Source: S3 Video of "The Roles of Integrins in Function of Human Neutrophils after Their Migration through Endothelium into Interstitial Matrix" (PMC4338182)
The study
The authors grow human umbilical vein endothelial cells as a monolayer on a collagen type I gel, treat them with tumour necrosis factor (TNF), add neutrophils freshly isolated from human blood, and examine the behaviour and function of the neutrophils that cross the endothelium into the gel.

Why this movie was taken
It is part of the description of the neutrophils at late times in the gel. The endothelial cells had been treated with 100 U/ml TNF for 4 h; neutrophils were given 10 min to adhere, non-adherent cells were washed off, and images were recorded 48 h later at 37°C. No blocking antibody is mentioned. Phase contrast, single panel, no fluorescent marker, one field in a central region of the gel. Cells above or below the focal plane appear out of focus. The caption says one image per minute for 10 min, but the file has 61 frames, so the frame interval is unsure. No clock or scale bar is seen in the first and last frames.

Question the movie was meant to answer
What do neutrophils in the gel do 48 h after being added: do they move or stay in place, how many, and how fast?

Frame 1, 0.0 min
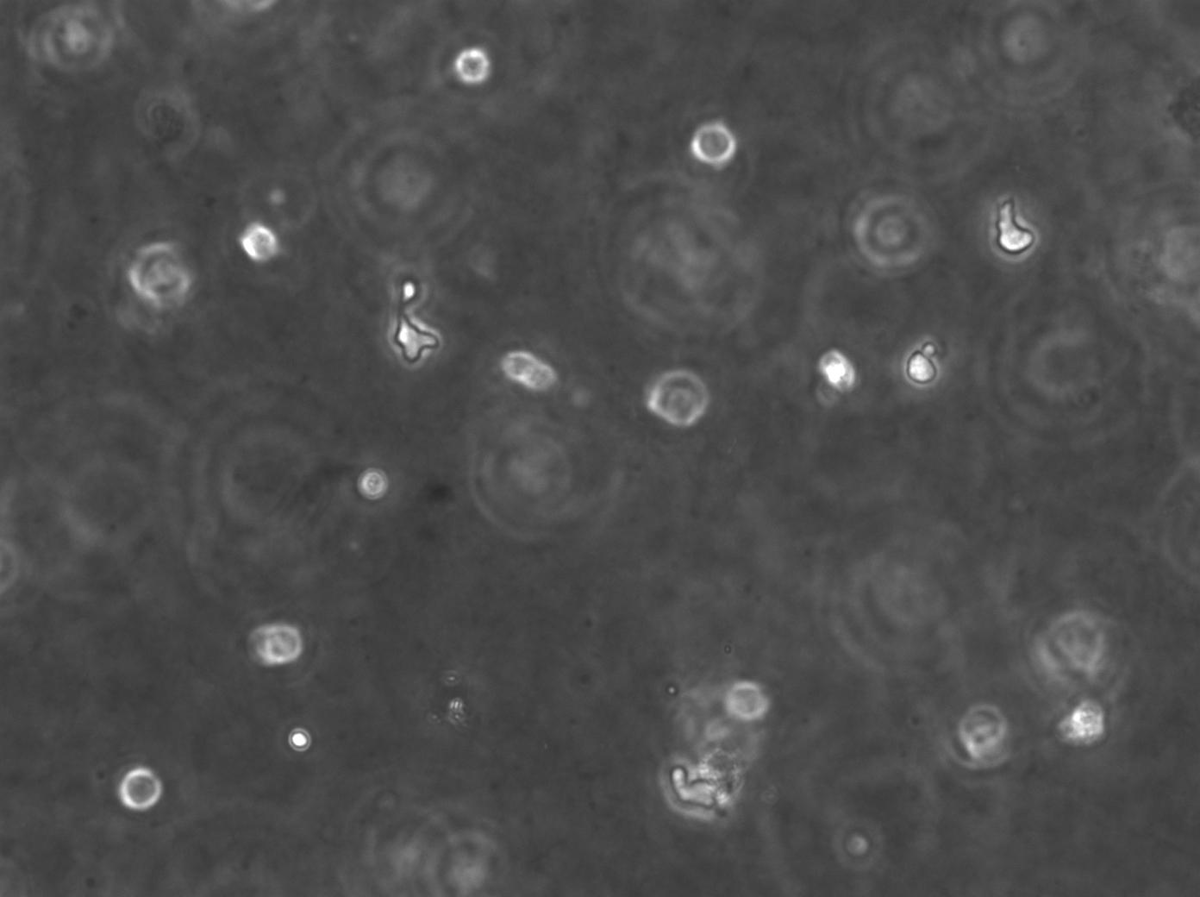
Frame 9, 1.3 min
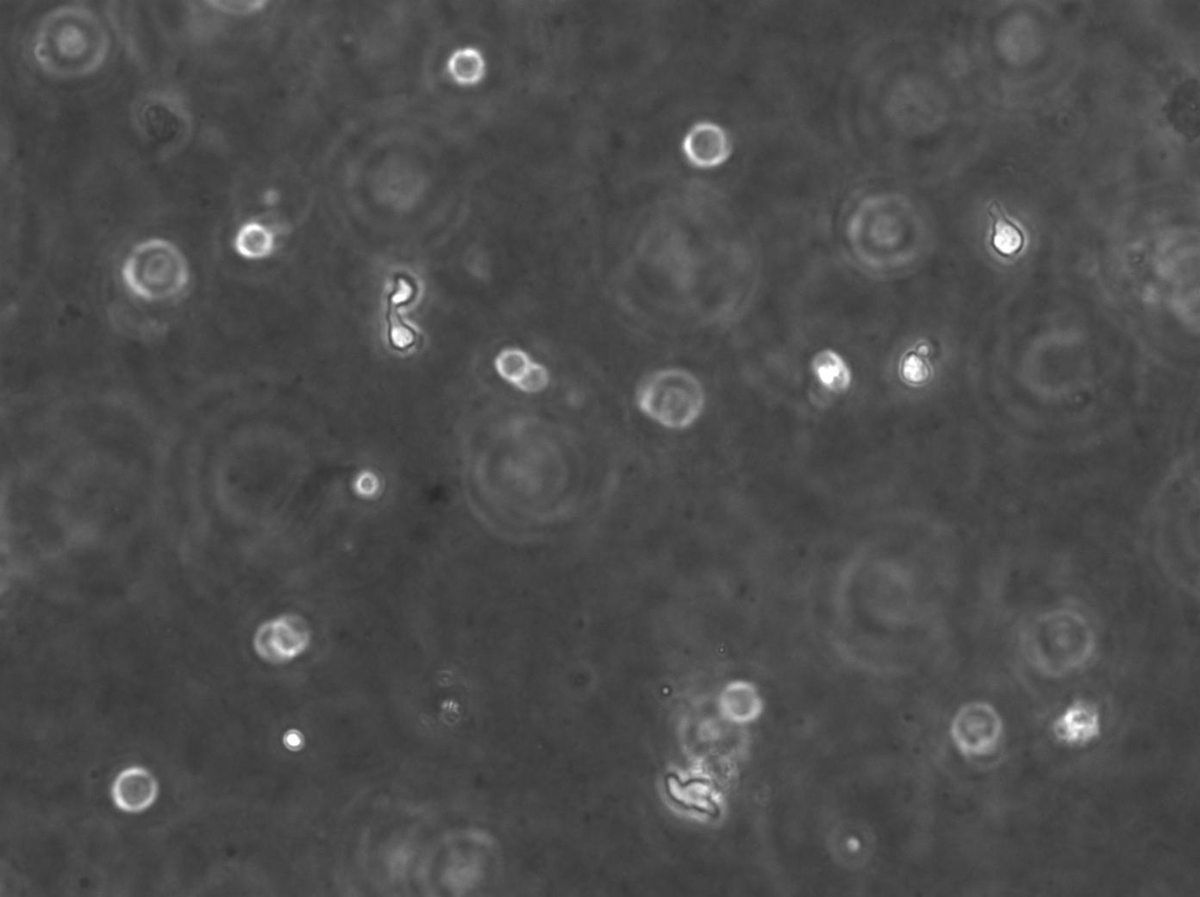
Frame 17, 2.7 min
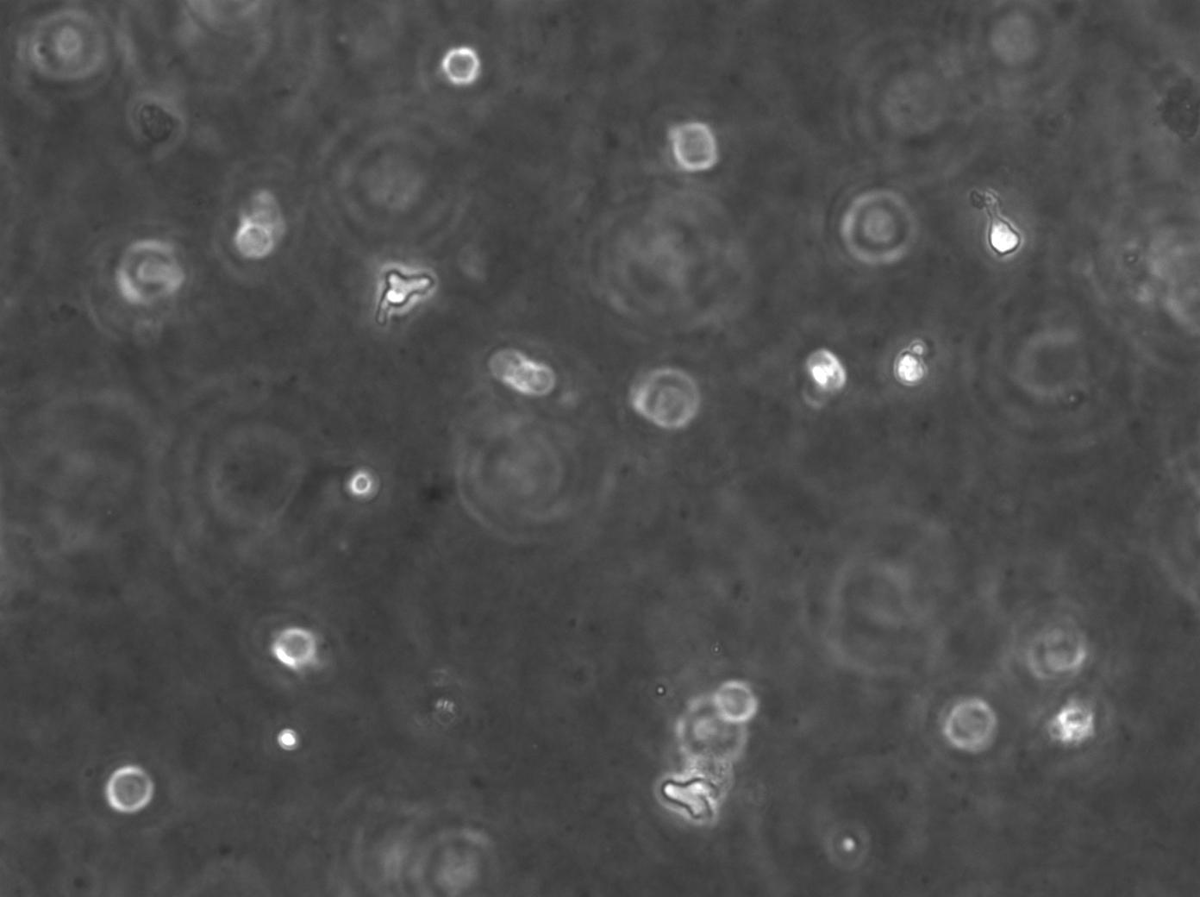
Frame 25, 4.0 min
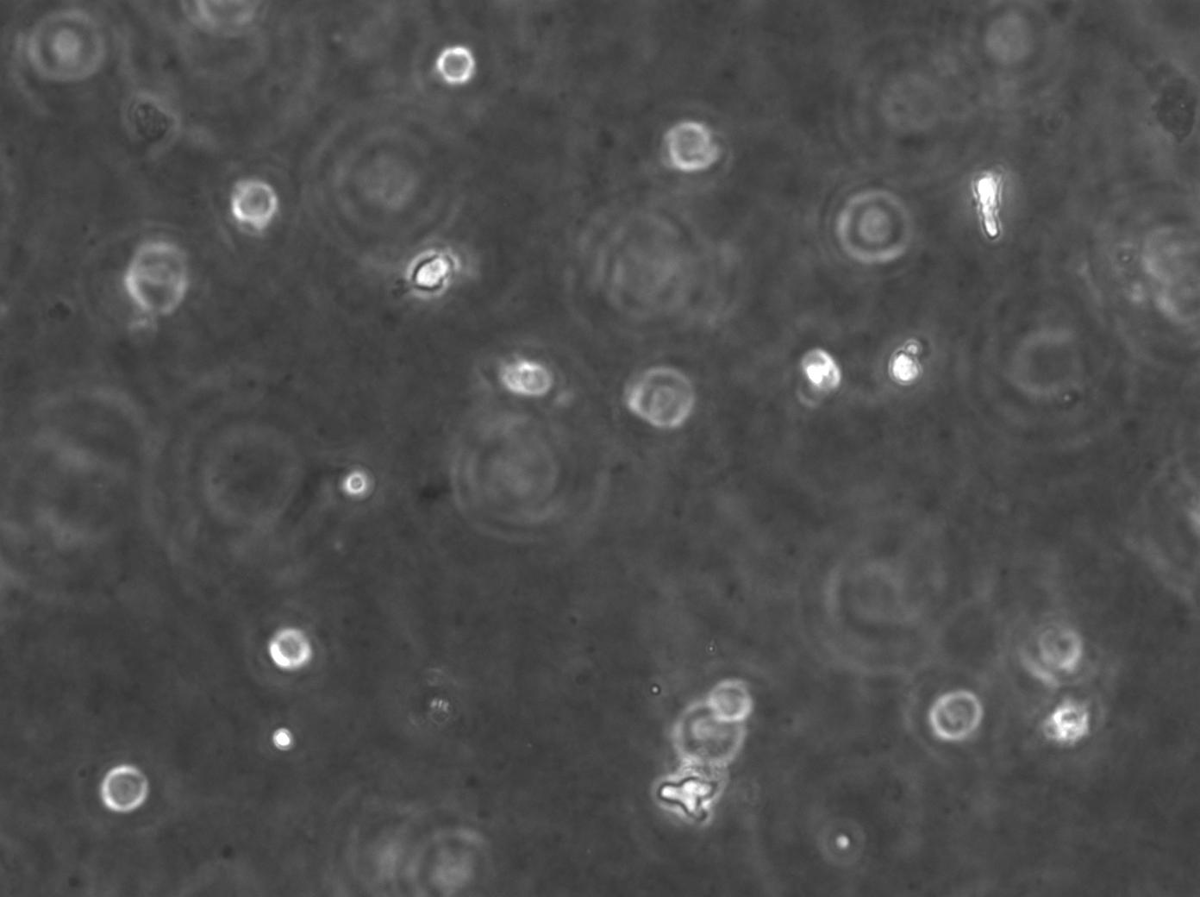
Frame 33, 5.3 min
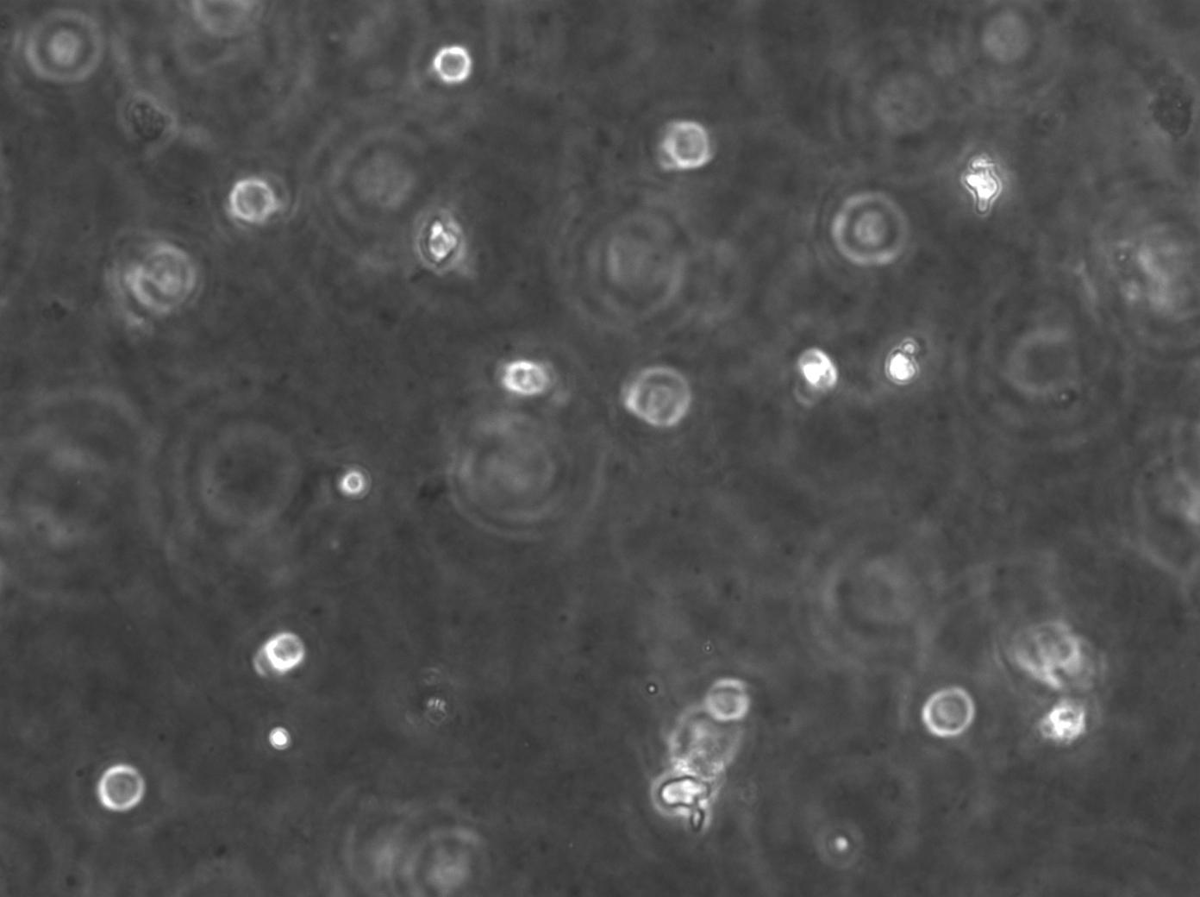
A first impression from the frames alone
A resting neutrophil extends onto a small particle, flows over it, and the particle is no longer seen: possible uptake. Seen: in frame 1 a small faint particle sits about one cell diameter from a smooth round cell. A faint process appears on that side by about 1.0 min, a broad lobe reaches the particle by 2.5 min, and from 2.7 to 3.3 min the body empties into the lobe. By 5.3 min the cell is round and roughly centred where the particle was (after drift), and the particle is not visible again. The notes describe the lobe and the half-diameter advance but not the target. Known: neutrophils take up debris and apoptotic fragments. Inference: this move may be directed contact and engulfment, showing retained phagocytic function at 48 h. The cell still overlaps the site at the end, so simple covering, or a particle at another depth, remains possible.

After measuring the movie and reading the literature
A neutrophil covers a speck; uptake not shown
One white blood cell in a collagen gel puts out a broad lobe, moves its body into it and covers a small fixed speck, but the movie cannot tell whether the cell ate the speck or simply moved across it.

What this movie cannot test comes first: it has no depth series and no uptake label, the speck is unidentified, and there is one event.

Near the upper left of the field a round neutrophil lies beside a small, soft, ringed speck. After drift correction the speck is fixed in the gel over frames 1-12. The cell sends a faint process to its right by frames 4-5; this broadens into a lobe, touches the speck at frame 16 and receives the cell body over frames 18-25. The cell then rounds up over the site. A particle-sized peak is present there in 13 of 13 early frames and in 0 of 20 frames from 21 to 40. The described sequence is therefore real and not drift.

Uptake is another matter. The lobe did not begin by pointing at the speck (25-34 against 67-69 degrees in frames 5-10), although it did turn towards it before contact (61-62 against 74-76 degrees). No push-out or pull-in of the speck is seen, whereas one published study of pipette-held fungal targets saw the target pushed outwards before being surrounded. Losing sight of the speck is weak evidence: its own image, added back under the cell, is recovered in only 8 of 20 frames at full contrast and in none at half contrast. Even so, 0 of 20 is fewer than 8 of 20, which counts somewhat against a speck simply seen through the cell. In the 24 h movie one speck is masked when a cell moves onto it, while another stays visible under a defocused cell.

The first reader stopped at frame 33. After frame 38 the cell moves up and left, and the old site comes to lie at its margin. A peak is found there in 10 of 16 frames from 46 to 61, but 2 of 23 control positions do as well. It may be the speck left behind or ordinary rim. A second cell in the field comes close to a faint speck and leaves it in place. Uptake is shown in 0 of 4 encounters looked at.

I commit to ordinary movement over, under or against the speck (inference, about 65%), with engulfment at about 25%. The source paper reports motility at 48 h and reduced bacterial uptake at 24 h, and Fig 4 has no 48 h bar. Uptake of apoptotic material by neutrophils is in print. A z-stack with pH-sensitive labelled debris would decide.

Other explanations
A. Real engulfment, about 25%. For: lobe contact, body flow and rounding over the target within about 10 frames; 0 of 20 peaks at the site afterwards; human neutrophils can engulf apoptotic material (PMC5302790). Against: no inclusion seen travelling with the cell, no seen push-out or pull-in, a peak back at the old site in 10 of 16 late frames (not decisive). Untested: internalisation. B. Particle at another depth, overlapped only in projection: a subset of the committed reading, perhaps half of it. For: the particle is soft and ringed, so probably defocused. Against: in S2 a particle overlapped by a defocused cell stays visible while here it is lost; the cells differ in brightness and focus, so the comparison is imperfect. C. The satellite is the defocused tip of the cell's own anchored process, about 7%. For: the cell flows into its place. Against: round, isolated, fixed, with a gap until frame 16; similar specks elsewhere (simple detector: 8 in S3, 12 in S2 in frame 1, may include other structures). D. Drift or registration artefact, under 3%: drift measured and removed.

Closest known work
Nearest opened: PMC5302790 (passages): human neutrophils engulf apoptotic cells in vitro, helped by serum complement; no gel, no 48 h cells. PMC1716176 (passages): mouse lung neutrophils with phagosomes holding apoptotic neutrophils and debris; fixed EM and histochemistry. PMC4466529 (passages): single human neutrophils extend a directed pseudopod to a target 5-15 um away and engulf endospores, pushing the target outwards and surrounding it in 2-3 min; live and one-on-one as here, but fungal targets in pipettes. PMC4338182 (source; passages): same movie, motility at 48 h and reduced bacterial uptake at 24 h. Not opened, listing only: PMC3551912 (zymosan), PMC8818728 (neutrophils in collagen gel). What is left as new: only the setting (48 h after crossing endothelium, in collagen), and only if uptake were shown, which it is not.

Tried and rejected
Drift as the cause: removed two ways. Gel versus cell coordinates for the late bright patch: similar scatter in both, does not separate left-behind particle from rim. Rim-brightness percentile: 61-81, inconclusive. Persistence of a peak at the site in frames 46-61: 10 of 16, equalled by 2 of 23 control positions, which are not independent of each other. Adding the particle image back: found in 8 of 20 frames at full and 0 of 20 at half contrast in frames 21-40, so absence there is only weakly informative; the test assumes intensities add, which phase contrast does not guarantee. Site brightness as a test of uptake: S2 gives one particle that stays visible and one that is masked. A second main-movie cell's lobe comes close to a faint particle at frame 13, then the cell rounds up and the particle remains. A statistical test of lobe direction was not run: too few cells. The first crop used wrong coordinates and missed the particle.

